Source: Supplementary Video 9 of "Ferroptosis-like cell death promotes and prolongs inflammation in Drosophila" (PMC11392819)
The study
The authors wound the ventral epithelium of living Drosophila embryos (stage 15 unless stated otherwise), film dying cells and the macrophages around them, and test whether lipid peroxidation, the process that drives ferroptosis, matters for the response.

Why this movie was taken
It compares macrophage behaviour after laser wounding with and without ferrostatin-1 (Fer-1), an established ferroptosis inhibitor. Left panel: embryo injected with DMSO (control). Right panel: embryo injected with Fer-1. Both were co-injected with SYTOX (green), a dye that enters cells whose membrane has lost integrity and so marks necrotic cells. Red is mCherry, in both the epithelium (mCherry-moesin) and the macrophages. The white curves outline the embryo. Tracked macrophages are marked by coloured dots and tracks: cyan for DMSO, magenta for Fer-1. Maximum projections from a spinning disc confocal microscope, ventral side. The clock is in minutes, from 0.0 (immediately after laser ablation) to 30.0; 61 frames, so about 0.5 min apart. Scale bars 10 µm.

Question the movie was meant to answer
How do macrophages move after a laser wound, and does Fer-1 make any difference?

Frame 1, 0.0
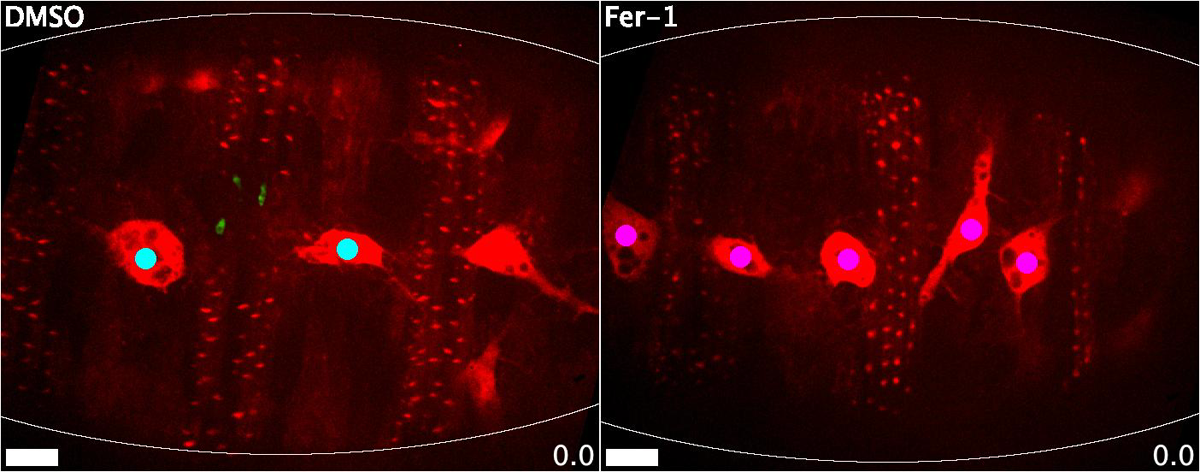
The embryo's ventral epidermis is a single-layered sheet, and macrophages (haemocytes) patrol the fluid-filled space between it and the nerve cord. Moesin binds cortical actin, so the mCherry reporter picks out the actin-rich denticle precursors as belts of bright dots, one belt per segment. The macrophages sit in a loose row along the midline, as expected at this stage. Several contain dark round vacuoles, probably phagosomes holding apoptotic corpses cleared during development.

A laser wound kills epithelial cells by rupture. In other work on fly embryos, damage triggers a calcium rise and DUOX-made hydrogen peroxide, and macrophages migrate to the wound within minutes. Fer-1 traps lipid radicals, so it tests whether lipid peroxidation in or around the damaged cells shapes that recruitment.

At this moment the tissue has only just been injured. In the DMSO embryo, SYTOX has entered three small bodies, probably the nuclei of ruptured cells, where a denticle belt is interrupted. The Fer-1 embryo shows no clear SYTOX-positive cell yet, which alone cannot mean protection, since dye entry takes time. The macrophages flank the DMSO wound but none touches the labelled cells. Their rounded or elongated shapes are a baseline, and no response can be judged yet.

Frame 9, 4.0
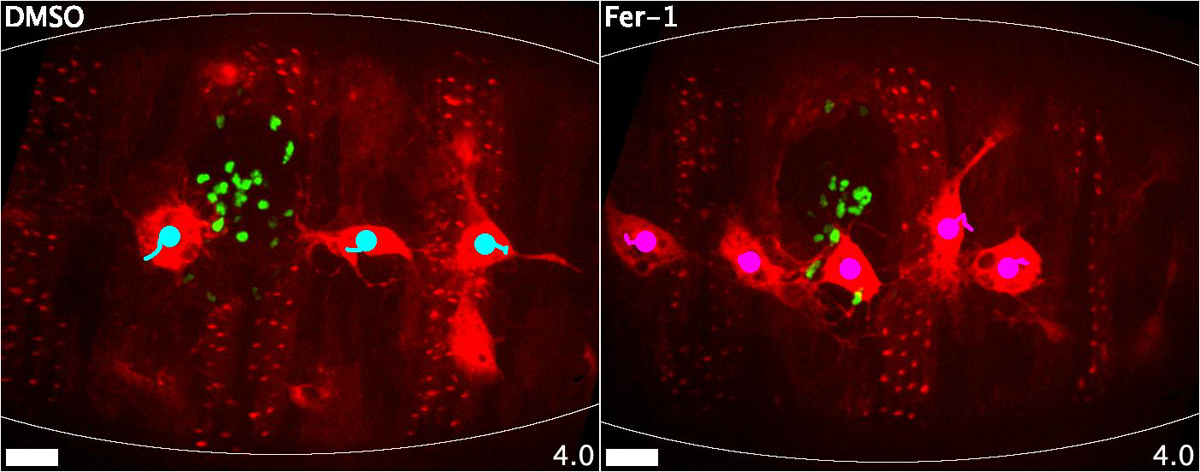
The laser-killed epithelial cells are losing membrane integrity, and nearby macrophages are beginning to respond in both embryos. In the Fer-1 embryo almost all SYTOX-positive bodies present now had appeared by two minutes and then brightened, as expected when dye binds exposed DNA, so its blank start reflected dye delay. In DMSO, bodies are still being added, from about 15 at 2 minutes to about 22, several scattered outside the main cluster. The epithelium has lost its moesin signal over a dark gap, roughly 20–25 µm across in both embryos and more sharply rimmed in Fer-1. Fer-1 has fewer labelled bodies, but its gap is no smaller.

In the DMSO embryo, the macrophage on one flank becomes spiky and advances several micrometres to the edge of the dead cells. The opposite one extends processes toward the wound without net approach, while the cell behind it moves about 4 µm inward against the tissue drift. In the Fer-1 embryo, one macrophage already lies against SYTOX-positive material. The two on one side move about 4 µm inward against the drift, whereas those on the other side gain little beyond it. Actin-driven protrusion is probably under way, and Fer-1 has not clearly blocked the early response.

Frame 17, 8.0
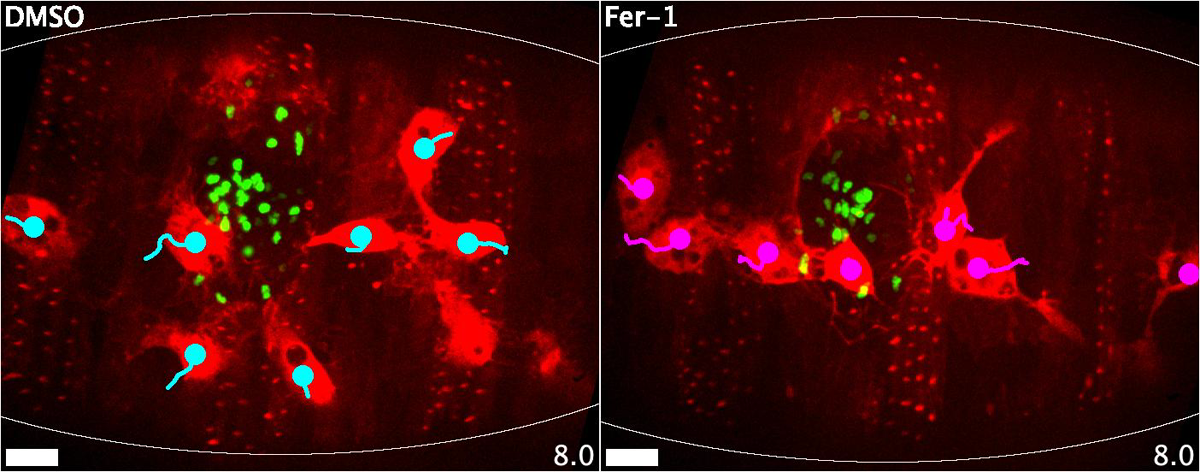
Necrosis is still spreading through the wounded patch as recruitment widens. SYTOX-positive bodies rise from about 22 to 29 in DMSO and 12 to 20 in Fer-1, some at the wound rim, so cells keep losing membrane integrity minutes after the laser, or dye reaches them late. In the DMSO embryo, macrophages lateral to the midline brighten and fill out, probably as they move up beneath the epithelium. One covers roughly 8 µm in 3 minutes, partly with the drift. Further along the midline, a macrophage withdraws its long rear process by about 5.5 minutes and shifts a few micrometres inward, as expected when a cell polarizes toward a cue.

In the Fer-1 embryo, macrophages converge along the midline from both sides, while the one already at the dead cells stays there. SYTOX-positive material overlaps its edges, consistent with early engulfment or mere superposition. A moesin-rich rim sharpens, and the gap narrows from roughly 21 to 18 µm across before macrophages cover it, so the epithelium itself is drawing in. Fer-1 therefore prevents neither recruitment nor early closure. More new cells enter in DMSO (four versus two tracks), but starting macrophage positions differ.

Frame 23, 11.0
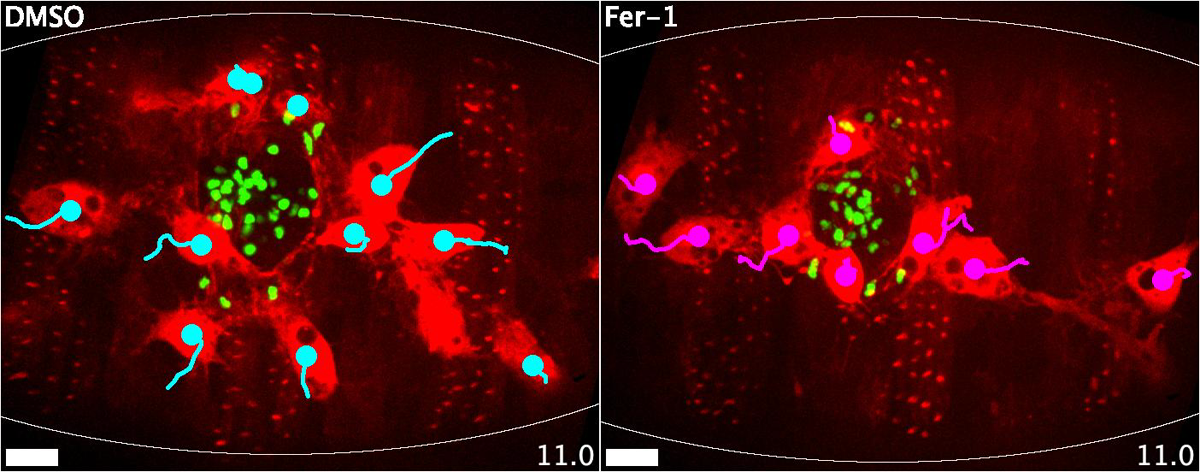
The macrophages are closing on both wounds while SYTOX-positive bodies go on accumulating, most clearly in the Fer-1 embryo, from about 20 to 27. In the DMSO embryo, the lateral cell flanking the midline covers about 11 µm in three minutes, its body following its leading process until it abuts two neighbours, and a cell further along the midline advances about 8 µm. More macrophages enter the imaged region from both sides. The cell opposite the first arrival barely moves, but its tip now meets the wound margin, so it may simply have arrived.

In the Fer-1 embryo, a macrophage retracts a process about 15 µm long as its body shifts inward, and another appears at the lateral margin, overlapping SYTOX-positive bodies, possibly engulfing them. Cells already in contact stay put, so Fer-1 still permits recruitment.

A moesin-rich rim now sharpens in DMSO as well, and the Fer-1 gap narrows further, here mostly because macrophages overlap it. Small epithelial wounds are known to assemble a contractile actomyosin cable at their edge (PMC3994776), the probable nature of these rims.

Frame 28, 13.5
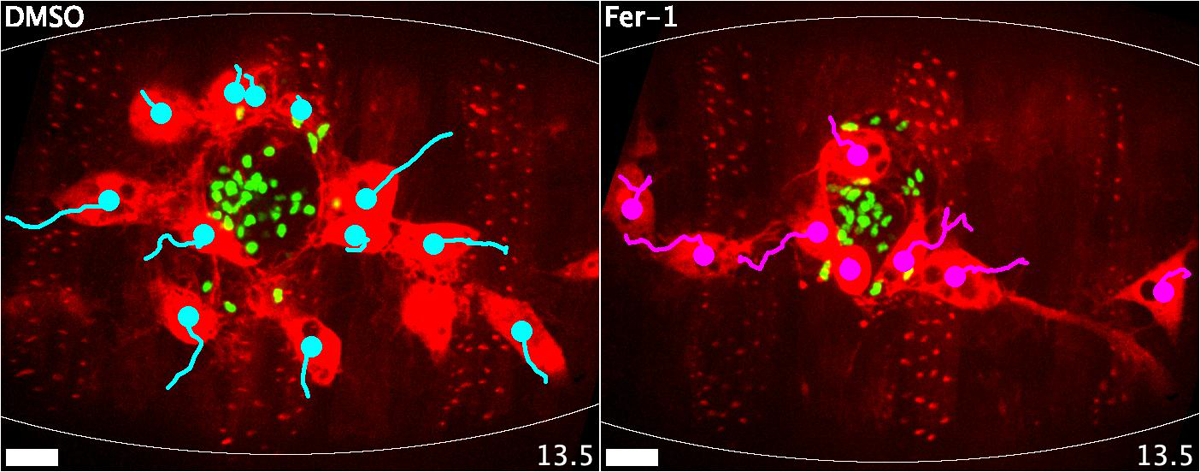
Long-range recruitment continues mainly in the DMSO embryo, while the Fer-1 macrophages rearrange on the wound they have already reached. In DMSO, a macrophage further along the midline crawls about 8 µm in 2.5 minutes behind a ragged leading edge that meets its neighbour at the wound, and a distant lateral cell advances about 7 µm. Another thickens from a faint strand into a rounded body beside the margin, bringing the tracked cells to 12. The cells on either side of the wound barely move, but one ruffles along its rim, probably probing debris with actin protrusions.

In the Fer-1 embryo, still with eight tracks, several cells at the wound move 4–6 µm inward. One spreads over SYTOX-positive bodies, and the exposed gap shrinks. Macrophage cover and epithelial contraction could both contribute. The outermost cells make no approach: one slides about 5 µm, mostly sideways, and ends about 4 µm farther from the dead cells. Fer-1 may weaken the distant cue while sparing short-range attraction, but one wandering cell is thin evidence. A smaller gap is not the explanation, since the two were similar early on, though Fer-1 has fewer SYTOX-positive bodies.

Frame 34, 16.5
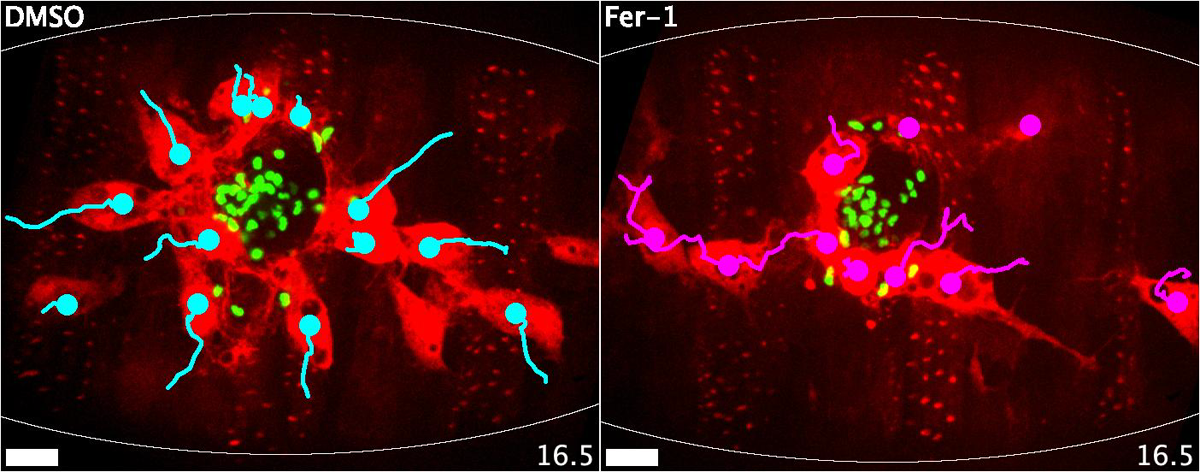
Recruitment is still drawing on distant macrophages, now in both embryos. In the DMSO embryo, a rounded lateral macrophage elongates and moves about 8 µm, its front merging with the cells at the wound margin. Another forms ring-shaped folds beside a SYTOX-positive body, then extends to the margin as its own body follows by about 4 µm. The rings resemble phagocytic or macropinocytic cups, but no uptake is visible. A thirteenth tracked cell approaches from afar.

In the Fer-1 embryo, an outer macrophage that had wandered now runs about 7 µm toward its neighbour along the midline, that neighbour advances about 5 µm, and two faint lateral cells bring the tracks to ten. Only the outermost cell on the opposite side makes no approach, moving little beyond the tissue drift. This weakens my suggestion that Fer-1 blunts the distant cue; delayed arrival remains possible.

The exposed Fer-1 gap roughly doubles in area as macrophages pull back to its edge, so its shrinkage by 13.5 minutes was largely macrophage cover. It is still narrower than at 8 minutes, consistent with some real epithelial closure underneath.

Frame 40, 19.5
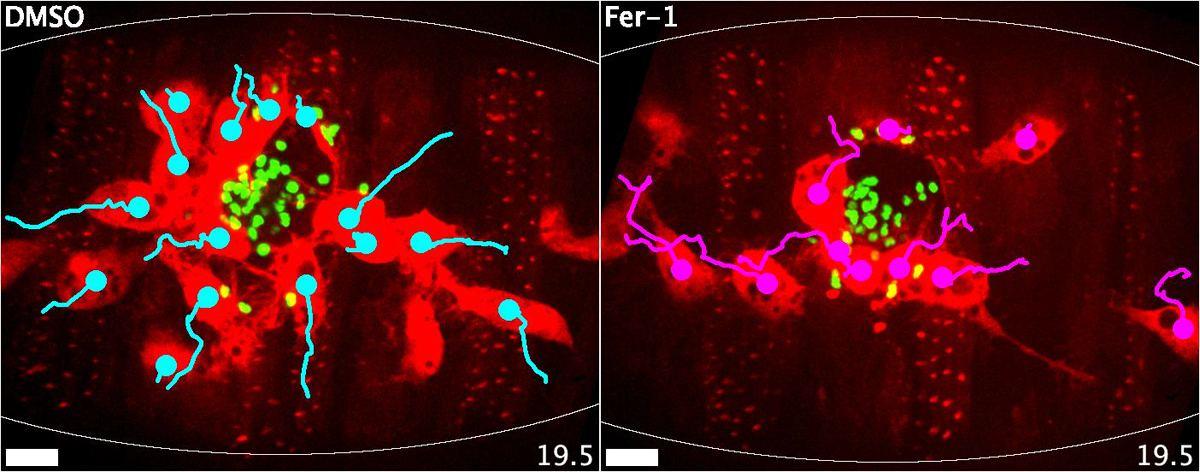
Macrophages keep building up at the DMSO wound, and those already there are packing into a denser mass over the dead cells. One cell on the lateral margin slides about 5 µm along the edge as its neighbours spread into the spaces between them. The mass increasingly overlaps SYTOX-positive bodies, consistent with engulfment, though none is clearly seen being internalised. Behind them, a distant macrophage covers about 7 µm. The vacuolated cell that had formed ring-shaped folds gains about 8 µm, over half of it in the last minute, and slides past the SYTOX-positive body it had been touching without carrying it along. Reaching the wound thus takes precedence over taking up that corpse, or the corpse resists uptake. Two more lateral cells bring the tracks to 15.

In the Fer-1 embryo, two midline macrophages each advance about 8 µm, but no new track appears. One cell slides about 6 µm around the margin, while the outermost opposite cell drifts roughly 5 µm, without approaching. Fer-1 therefore leaves motility intact; fewer recruits could reflect a weaker cue, fewer dead cells or fewer macrophages within reach.

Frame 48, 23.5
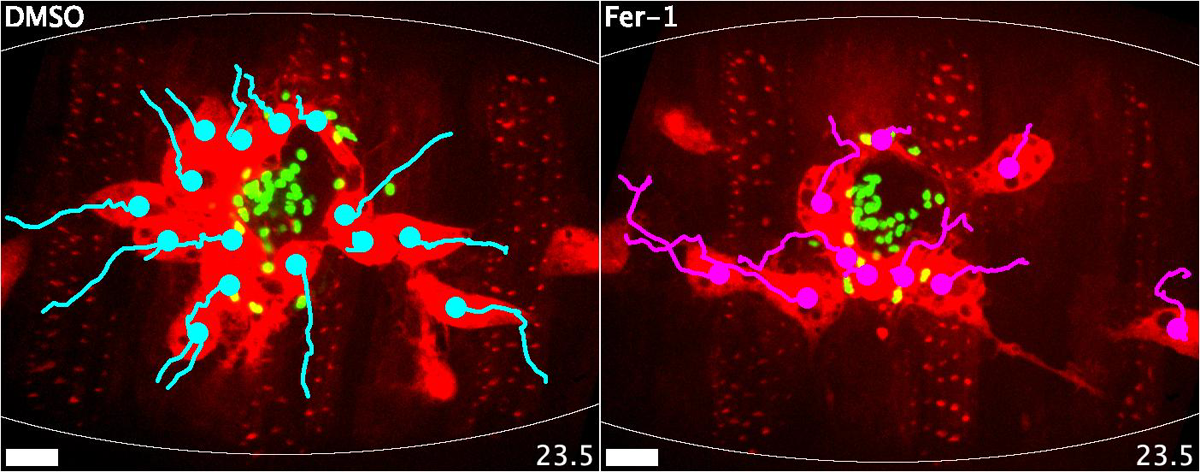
Recruitment in the DMSO embryo is now mostly late arrivals joining the mass, with no new tracks. One lateral macrophage streams about 16 µm inward, slowly at first, then about 9 µm in the last 1.5 minutes, until it wedges between neighbours at the wound. Two others cover 9–10 µm, one against a tissue drift of 2–3 µm. Macrophages already at the wound move little beyond that drift, and the clear pockets between the vacuolated cell and its neighbours fill in. A SYTOX-positive body at the cluster's edge shifts about 4 µm, partly with the drift, away from the other dead cells into macrophage signal, the best hint of uptake so far, though projection cannot prove it. One untracked cell instead rounds up and leaves a ragged strand, so the response is not uniform.

In the Fer-1 embryo, still with ten tracks, two midline macrophages advance 7–8 µm and a lateral one about 6 µm wound-ward, while the outermost opposite cell stays put. Fer-1 macrophages therefore still respond, but fewer accumulate here. The early gap was no smaller than in DMSO, but fewer cells took up SYTOX, and the number of macrophages within reach is unknown.

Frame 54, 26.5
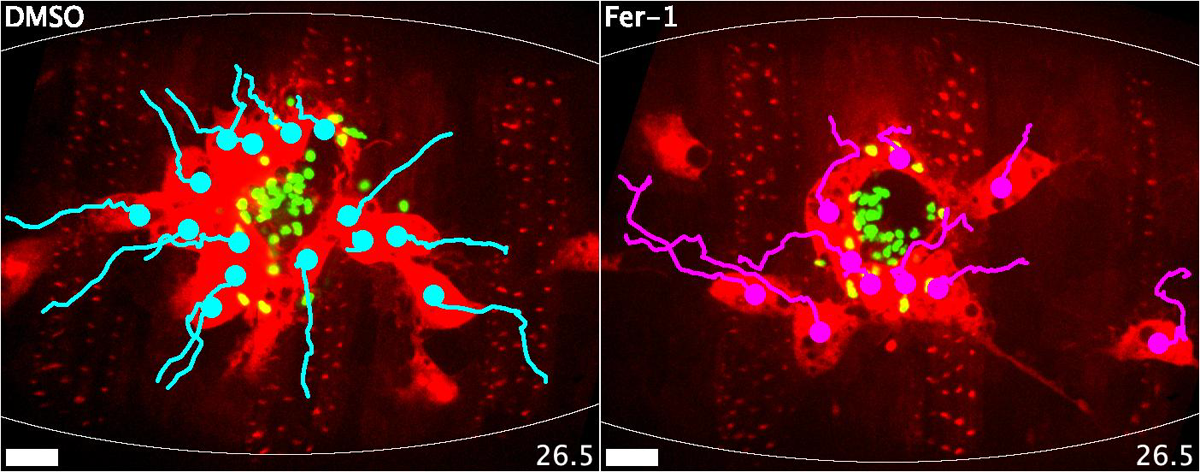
Macrophage recruitment is slowing in the DMSO embryo but not clearly in Fer-1, with no new tracks in either (15 and ten). In the DMSO embryo, movement is now mainly compaction: several peripheral macrophages each shift about 5 µm inward and broaden into the mass, while cells at the margin move little beyond tissue drift. The exposed gap narrows, mostly through macrophage cover.

In the Fer-1 embryo, macrophages thin and spread into a more continuous ring around the dead cells, and a lateral macrophage's leading process meets it. The ring shows they still spread on the wound margin. One midline macrophage beside the ring shifts about 7 µm laterally as the cell behind it advances about 8 µm into contact. Roughly half of its shift is tissue drift, and it still touches its neighbours, so it sidesteps rather than leaves. Fly macrophages are known to repel each other on collision (PMC4398973), a possible cause. The outermost opposite cell finally turns wound-ward, gaining about 5 µm, mostly in the last minute, so its earlier wandering was not a lasting loss of response.

An untracked Fer-1 macrophage reveals a vacuole 4–5 µm wide, newly formed or rotated into view.

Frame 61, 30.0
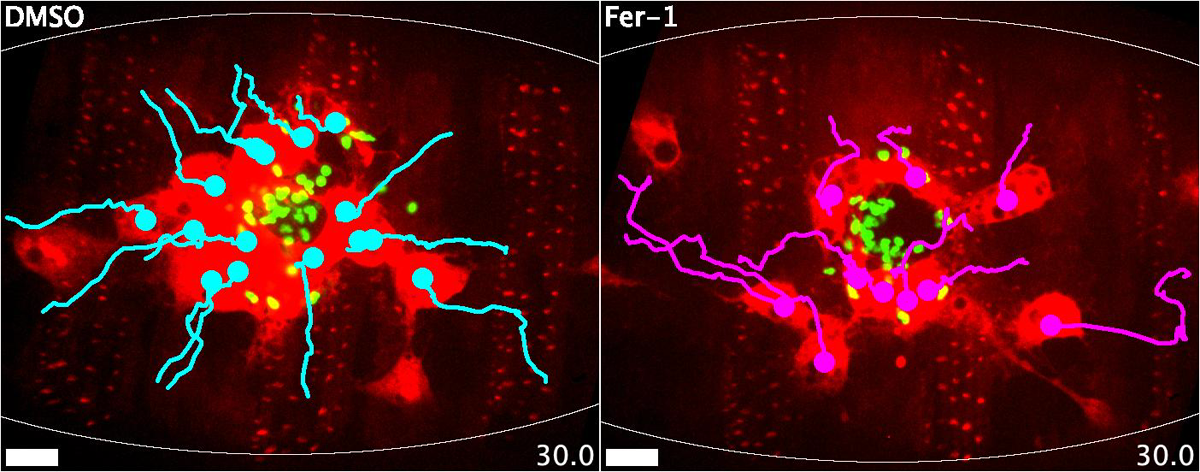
The Fer-1 embryo's outermost tracked macrophage now commits to the wound, showing that its macrophages can still migrate directionally. This cell covers about 21 µm in 3.5 minutes, peaking between 8 and 9 µm/min at about 29 minutes. It first advances behind a frayed front with a tapered tail, then retracts the tail and rounds up as it continues, consistent with frontal actin protrusion and rear contraction. Another midline cell gains about 6 µm, its sidestepping neighbour ends a few micrometres farther from the dead cells, linked to the ring by thin processes, and cells at the wound mostly follow tissue drift.

In DMSO, several cells move 4–6 µm and pack tightly, covering most of the gap, while an untracked vacuolated macrophage approaches along the midline. The Fer-1 gap stays partly open, with about twice the exposed area.

The movie ends with 15 DMSO tracks and ten for Fer-1, with more of the latter still outside the cluster. This fits lipid peroxidation strengthening recruitment without being essential. The early gaps were similar in size, but one embryo each cannot exclude differences in dead-cell number or available macrophages.

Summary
Fly macrophages patrol beneath the ventral epidermis and turn toward cells killed by injury. SYTOX begins entering ruptured epithelial cells within a minute in both embryos, but labelled bodies roughly double after the first two minutes, from about 15 to 33 in DMSO and 11 to 27 in Fer-1 by 11 minutes, some at the wound rim. A moesin-poor gap of similar size, roughly 20–25 µm, opens in both. The nearest macrophages respond by 4 minutes. By 8 minutes cells converge from several sides, with seven tracked in each embryo.

The DMSO response then keeps widening. Lateral and distant macrophages crawl in behind leading processes, tracks reach 13 by 14.5 minutes and 15 by 18, and the cells compact over most of the gap by 30 minutes. In the Fer-1 embryo, macrophages reach the dead cells early and form a ring around them, but tracks stop at ten by 16.5 minutes and some cells wander. The outermost one runs toward the cluster only around the end.

The Fer-1 epithelial rim draws in early, but later gap cover comes largely from macrophages in both. Damage signals such as hydrogen peroxide, known from other work (PMC3629559), probably guide them, but no signal was imaged here.

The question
Macrophages move inward from several directions, mostly stay once they touch the wound, and pack around it. Fer-1 does not stop this: tracks are equal at 8.0, and macrophages cover more area within 25 µm of the dead cells in Fer-1 than in DMSO until about 11 minutes. The difference appears afterwards. From 8 to 16.5 minutes that area grows nearly fourfold in DMSO but about 1.5-fold in Fer-1, and at 30.0 the DMSO embryo has a dense mass from 15 tracks, the Fer-1 embryo a thinner ring from ten, with several cells outside it. This fits lipid peroxidation strengthening recruitment without being essential. The movie answers only partly. Each condition is one embryo, the DMSO wound shows more SYTOX-positive bodies, macrophages outside the field are unknown, and some visible cells are untracked. It also cannot show whether Fer-1 acts on dead cells, neighbours or macrophages.

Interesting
First, the outermost Fer-1 macrophage wanders for about 18 minutes, then covers about 21 µm in 3.5 minutes. Its motility is clearly intact; late detection of a weak cue is a guess. Directionality against distance and time in many embryos with matched wounds, with local hydrogen peroxide imaged, would test this.

Second, SYTOX-positive bodies keep appearing for about ten minutes after the laser, in both embryos. The increase is clear, its cause is not: cells may die late, or dye may reach them late. Another movie of this study shows the same central cluster plus a rim of labelled cells. Late necrosis persists with Fer-1 here, so Fer-1 does not abolish it. A lipid-peroxidation sensor together with SYTOX, in many matched wounds, would show whether peroxidation precedes the late labelling and whether Fer-1 reduces it.

Third, macrophages in both embryos overlap SYTOX-positive bodies at the wound's edge, while many in the centre stay uncovered at 30.0. Overlap may not mean clearance: one DMSO macrophage slides past a labelled body and leaves it in place, and this study describes minimal uptake of large, intact corpses. I am moderately sure of the pattern and unsure of uptake, because these are projections. Optical sections with a phagosome-membrane or acidification reporter, plus loss of the engulfment receptor Draper, would test it.

